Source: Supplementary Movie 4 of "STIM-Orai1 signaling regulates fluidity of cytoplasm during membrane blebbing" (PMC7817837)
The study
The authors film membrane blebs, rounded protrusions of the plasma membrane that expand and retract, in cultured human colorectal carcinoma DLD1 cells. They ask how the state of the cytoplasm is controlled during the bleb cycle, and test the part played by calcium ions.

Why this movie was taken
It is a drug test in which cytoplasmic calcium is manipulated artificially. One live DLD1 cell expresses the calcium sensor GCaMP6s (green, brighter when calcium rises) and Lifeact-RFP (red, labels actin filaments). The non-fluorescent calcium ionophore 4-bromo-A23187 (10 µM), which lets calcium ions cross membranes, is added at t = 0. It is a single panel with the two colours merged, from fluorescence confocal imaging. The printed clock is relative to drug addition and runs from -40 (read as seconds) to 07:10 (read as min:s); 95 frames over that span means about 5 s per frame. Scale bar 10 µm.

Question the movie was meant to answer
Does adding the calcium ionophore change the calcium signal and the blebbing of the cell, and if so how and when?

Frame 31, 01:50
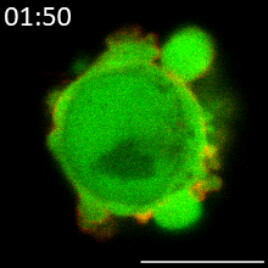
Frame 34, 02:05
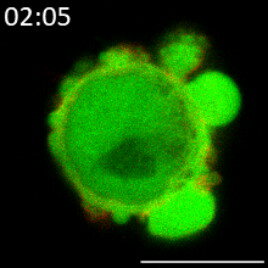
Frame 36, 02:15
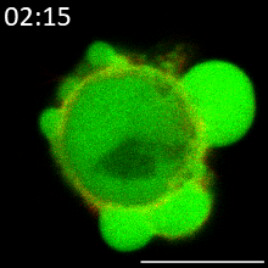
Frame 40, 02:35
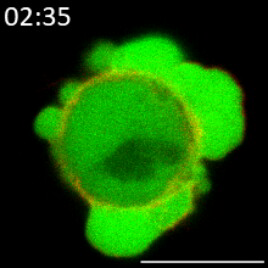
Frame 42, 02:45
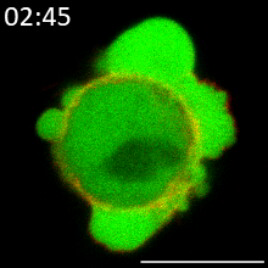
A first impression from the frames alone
Calcium rise is followed by a lasting inner Lifeact shell while peripheral actin weakens. Seen: bright margin clumps fade by about 02:05 while a continuous Lifeact band forms around the round interior and stays visible to 07:10, even under large rim-poor blebs. Known: in other cells calcium influx triggers brief INF2-dependent perinuclear actin and cortical loss (PMC5140269, cited in the summary). Here the band lasts minutes with calcium still high. Inference: this is either sustained perinuclear assembly or the original cortex left as a free-standing shell after membrane peeled from much of the cell. Dark, faintly Lifeact-positive material lies inside the band on one side, so the band may enclose organelles as well as the nucleus, which favours an old-cortex shell there.

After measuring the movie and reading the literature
Calcium flood shifts actin onto the nucleus
In one blebbing cancer cell flooded with calcium by a drug, the actin label drops at the cell edge and builds up as a continuous ring just outside the nucleus about 40 seconds after calcium rises, then partly fades, which resembles a known calcium response of actin.

This rests on one cell, and no movie of a second ionophore cell or a vehicle control exists. Marker, INF2 and myosin tests cannot be run here.

Seen. Before the ionophore, a thin layer of cytoplasm surrounds a large nucleus, visible in the calcium channel as a disc with a dim rim. Lifeact lies outside that layer, at the margin and on retracting blebs. Calcium reaches half its rise at 01:30. Over the next 40 s the label leaves the margin and gathers beside the nucleus, half-way by 02:10, on a plateau near 02:55-03:40. The nucleus keeps its size through this step while the brightest actin goes from 1.2 to 0.5 µm outside it. Actin beside the nucleus rises in 24 of 24 angular bins, doubling overall; in four earlier intervals it rose in only 1-3 of 24. Nucleoplasm red does not follow the green rise, so this is not bleed-through.

The observation holds, with two limits. The band is not steady: about 60% of the gain is gone by about 06:00. And actin signal was already falling before the drug.

Inferred: new actin or old cortex? In the bleb-poor arc at lower left, cell width barely changes, yet total rim Lifeact rises in 3 of 3 bins, by 37-134%; it fell there in earlier intervals. A faint mesh also appears in cytoplasm at lower right while clumps remain outside it. These favour assembly. But that arc is only 45 degrees wide. Over all angles total red rises in 9 of 24 bins, falls in 11, and declines by 11%; double peaks are nearly absent; Fig. 6c shows an annulus under Latrunculin B, and remnant cortex is known at bleb bases in these cells. Thapsigargin shows no clear ring. I put assembly as main cause at about 60%, with inward cortex contributing.

Known. Wales and colleagues described INF2-dependent perinuclear and ER actin with cortical loss after calcium influx, scaling with calcium duration. Hadad and colleagues state that A23187 induces the rim. The source paper displays the ring in Fig. 3a without comment and mentions INF2 only for severing and depolymerising actin.

What is left is modest: the paper explains enlarged blebs by fluid cytoplasm, while its own example cell moves actin signal from margin to nucleus at the same time. Whether that contributes to the blebs is untested. INF2 loss, an ER or nuclear-envelope marker, blebbistatin and a vehicle control would decide it.

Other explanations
Old cortex left or pulled in as a shell while membrane peels and cytoplasm empties into blebs, perhaps by calcium-driven contraction: about 28% as main cause, and a likely contributor on bleb-rich sides. For: single sliding peaks, 0-2 of 48 double peaks, total red falling in 11 of 24 bins, blebs growing outside the band, and Fig. 6c, where a thick Lifeact annulus surrounds a small interior at 160 s in Latrunculin B, where assembly should be poor. Against: total gain in 3 of 3 bleb-poor bins; no continuous ring in Movie 7, although Latrunculin also dissolves cortex, so that control is weak.

Lateral or vertical flow of filaments into the bleb-poor arc: about 7%; would mimic local gain and cannot be excluded in one plane of one cell.

Focus change or cell flattening: about 4%; nuclear radius and nucleolus stay steady through the transition.

GCaMP bleed-through: under 1%.

Display scaling: rejected, since the band doubles while nucleoplasm red and the total do not rise.

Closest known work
Nearest: PMC5140269 (passages opened), Wales 2016: calcium influx triggers INF2-dependent ER and perinuclear actin with cortical loss in all cell lines tested, with ionomycin within 60 s; insensitive to blebbistatin, blocked by latrunculin A and cytochalasin D; kinetics scale with the duration of calcium influx. Same: trigger, place, reciprocity, partial return. Different: usually reversed within about 2 min; here still visible after 4-5 min, in a blebbing DLD1 cell, with large blebs outside the ring.

PMC12868199 (passages opened), Hadad 2026: ERM proteins support the rim; it states that A23187 or ionomycin induces perinuclear rims through INF2 (citing Shao 2015 and Wales 2016). Same drug family and ring; melanoma and HeLa cells.

PMC6872576 and PMC11549082 (search abstracts only): calcium- and INF2-linked actin inside the nucleus; here the signal is outside it.

Shao 2015: not found in the searches, known only through these papers.

Left as new: the ring in a blebbing DLD1 cell, and its coincidence with the enlarged blebs.

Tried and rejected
Bleed-through, duplicate frames (none), nuclear size change and focus were checked and rejected. A first circular fit to the nucleus jumped between two solutions (71 and 62 px) and was replaced by a traced edge. The two-peak test did not separate assembly from sliding cortex; with layers about 1 µm apart it is weak. An earlier statement of mine that total Lifeact about doubles at lower left was drawn from one 30-degree sector; its neighbour, counted to 45 px out and so including a retracting bleb, fell. Rim-limited bins gave 3 of 3 up, x1.37-2.34. The idea that organelle-rich dark material favours an old-cortex shell is not upheld overall: the band follows the nuclear edge on most sides by frames 37-41, though it is wide and diffuse at right. 'Calcium still high' during the partial reversal cannot be tested with a sensor near saturation.

